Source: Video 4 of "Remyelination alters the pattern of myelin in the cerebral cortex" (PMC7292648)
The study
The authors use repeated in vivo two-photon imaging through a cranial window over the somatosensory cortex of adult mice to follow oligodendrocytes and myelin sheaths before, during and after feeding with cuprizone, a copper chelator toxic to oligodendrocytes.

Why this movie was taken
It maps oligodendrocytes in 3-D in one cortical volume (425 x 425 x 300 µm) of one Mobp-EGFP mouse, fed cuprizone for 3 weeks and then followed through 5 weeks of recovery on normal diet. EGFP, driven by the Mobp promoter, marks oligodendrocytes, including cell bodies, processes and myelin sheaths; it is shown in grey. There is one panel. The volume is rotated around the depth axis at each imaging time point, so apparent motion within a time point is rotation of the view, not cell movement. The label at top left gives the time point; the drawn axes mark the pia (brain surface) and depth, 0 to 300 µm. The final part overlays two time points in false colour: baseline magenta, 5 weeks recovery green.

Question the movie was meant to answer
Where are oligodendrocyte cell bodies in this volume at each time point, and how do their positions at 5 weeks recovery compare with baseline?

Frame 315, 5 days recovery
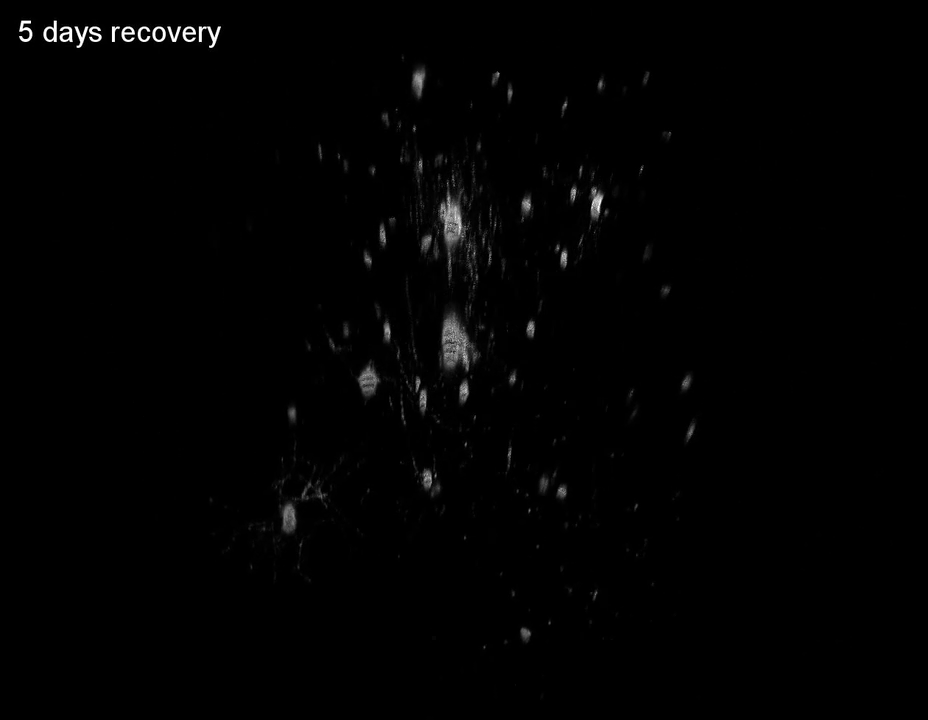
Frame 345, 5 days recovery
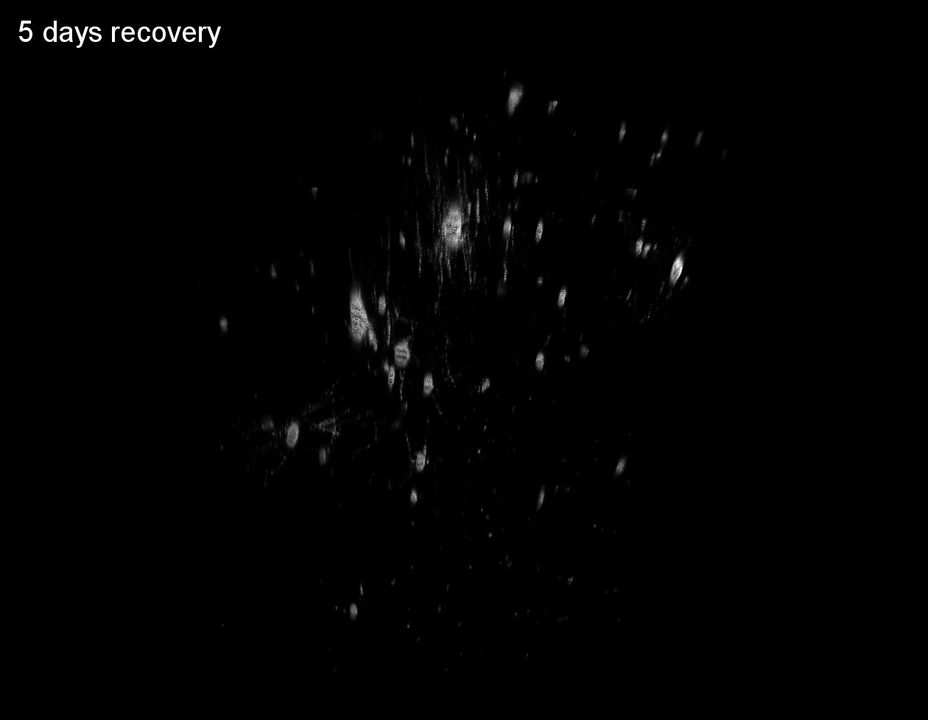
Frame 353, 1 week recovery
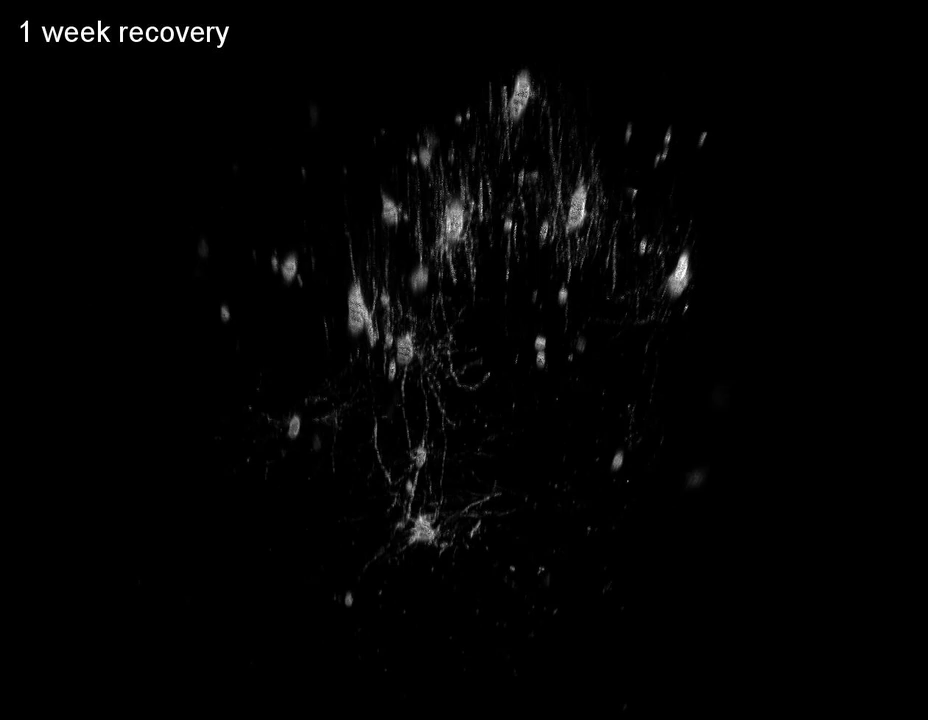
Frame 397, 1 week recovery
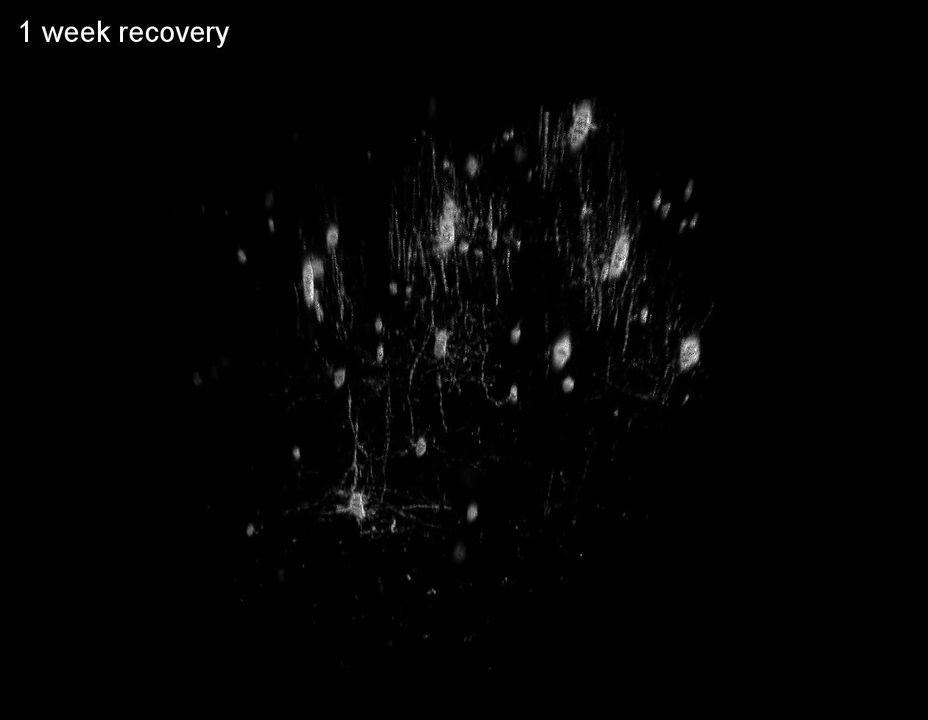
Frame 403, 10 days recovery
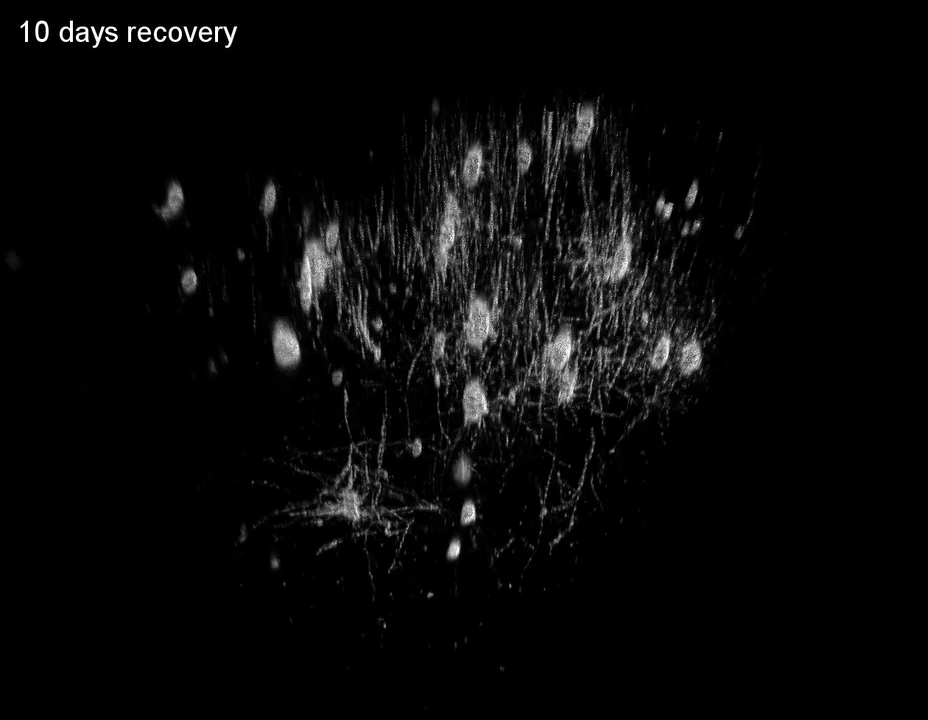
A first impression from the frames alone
New oligodendrocytes may pass through a short large, bright, arbor-rich stage, so soma size could report cell age. Seen: cells with no earlier counterpart usually arrive large and bright, some with radiating strands. Cells present for longer in the same block are smaller and smoother. The pattern repeats at day 3, 1 week, 10 days and again at 5 weeks, when fresh large somata sit among small dim established ones in the same session. A within-session contrast cannot come from session-wide gain alone. Known: young oligodendrocytes extend excess processes and later prune them. Inference: soma swelling and high Mobp-EGFP may mark a stage of peak membrane synthesis, so snapshots could be used to date cells.

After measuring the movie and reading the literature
New oligodendrocytes start large, then shrink with age
Most newly formed myelin-making cells in these mouse cortex movies have larger cell bodies than their neighbours, and four of four followed in an unfed mouse later shrank, a pattern the same laboratory published in 2021 as a way to estimate cell age.

One needed test did not come out: shrinkage of individual cells could not be shown in Video 4 itself. Only 6 of 36 new cells could be followed to the next session, and two of those grew; an earlier tracker also gave mostly growth or no difference. The claim that cells shrink therefore rests on other movies and on published work.

What Video 4 does show is a size contrast within sessions. The view does not jump when the label changes, so new cells can be compared with carried-over cells from the same angle. Of 38 hand-marked new cells, 34 exceeded the median soma area of carried-over cells. The contrast was 4.7-fold at 3 days, inflated by shrunken dying neighbours, and 1.5 to 2.1-fold at 3 to 5 weeks. At 1 week and 10 days it disappeared with another segmentation setting, and unassisted matching was weaker. The two cells named at 5 weeks are new and large, but six cells are new there and two are small. Brightness inside the soma differed at only one of six sessions.

In the sham-fed movie, eight established somata give an internal ruler. All 4 of 4 new cells ended smaller relative to it than when first seen, two of them at about established size within two weeks. In Video 3, 7 of 7 fell, and in Video 1, 7 of 9, both without a gain reference. The sham cells argue against an injury response, though they come from one movie.

The best account is a normal maturation stage. The link to peak membrane synthesis is untested. The source paper reports the arbor side: new cells, control or regenerated, extend, retract and prune before settling. I found no soma sizing in its text passages or in the eight figures viewed; Figs 6 and 7 were not opened.

The soma result is already in print. PMC8072161 measured soma volume in tracked cells in the same model: 1.6, 1.4, 1.2 and 1.0 times stable cells at 1 to 4 weeks after cuprizone, with matching values in unfed mice, and proposed volume as a predictor of cell age.

What remains is a weak hint that some cells swell before shrinking: 1 of 4 sham cells and 2 of 2 five-day cells in Video 4, with other cells showing no such rise. EGFP filling or arbor overlap could produce it. The finding is real in part, explained and known.

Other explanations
1. Session gain or display scaling. Against: the contrast is within a session, and Video 2 is normalised (established area CV 0.11). For: it is strong in raw courses; matched cells changed area by 1.40x and 0.57x between sessions, so the Video 1 and 3 declines alone prove little. About 3% as the whole cause.
2. Bright-cell halo, clipping, or crowded processes merging with the soma. Against: half-maximum area differs in Video 4 while median intensity mostly does not. For: 1 wk and 10 d contrasts vanish with another opening radius, and Videos 1-3 are saturated. A contributor to the size of the effect; about 5% as the main cause.
3. Comparison cells are shrunken and dying. Important at 3 d to 1 wk; PMC8072161 reports shrinkage to 0.7x under cuprizone. It inflates early ratios but cannot explain 3-5 wk or the sham movie.
4. Perspective. Against: three of five large or new 5 wk cells followed kept median rank 2-4 of about 45; but tracks covered 11-41 frames, not a full turn, and one new cell was exactly average.
5. Response to injury. Against: present in the sham movie and published controls.
6. Selection by eye. The hand list was not blind; automatic matching gave the same direction at 3 d, 3, 4 and 5 wk but weaker statistics.

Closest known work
Nearest: PMC8072161 (opened), 'Automated in vivo Tracking of Cortical Oligodendrocytes', 2021, which cites the source as 'our prior studies'. Same: Mobp-EGFP mice, somatosensory cortex, cuprizone, two-photon imaging, and the claim itself: soma size 'progressively decreases after their generation... providing a means to predict cell age'. It tracked soma volume in 250 new cells, included unfed controls, and gives age probabilities from volume (above 5,000 µm3, almost certainly 1 week old). Differs: weekly sampling, decay described from first appearance, no constant reference fluorophore, BCAS1 or membrane-synthesis test found. Left as new: only a possible short swelling before the shrinkage, weakly evidenced.
PMC7292648 (source, opened): arbor refinement after appearance; no soma sizing found.
PMC11657928 (opened, a check, keyword passages only): LncOL1-based labelling of new oligodendrocytes; no soma size by age in those passages.
PMC12436990 (title and opening only, not opened): newly generated oligodendrocytes in aged corpus callosum.

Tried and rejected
Three trackers through the rotation failed to give an ageing curve for Video 4: automatic linking (1-3 young cells per interval, mostly against shrinkage), velocity following in the overlay (11-41 frames), and seeded tracking (6 of 36 cells). Automatic segmentation at 10 d picked up arbor fragments as 'new' (50 of 79), hence hand-verified lists. In the brighter 1-week-cuprizone session unmatched objects were smaller than matched cells (170 vs 251 px), so lack of a match does not itself create large objects. Video 1 areas are unreliable because its display ceiling varies. A 'NEW5w' site in Video 3 matched a lost cell inside the search radius and was dropped.

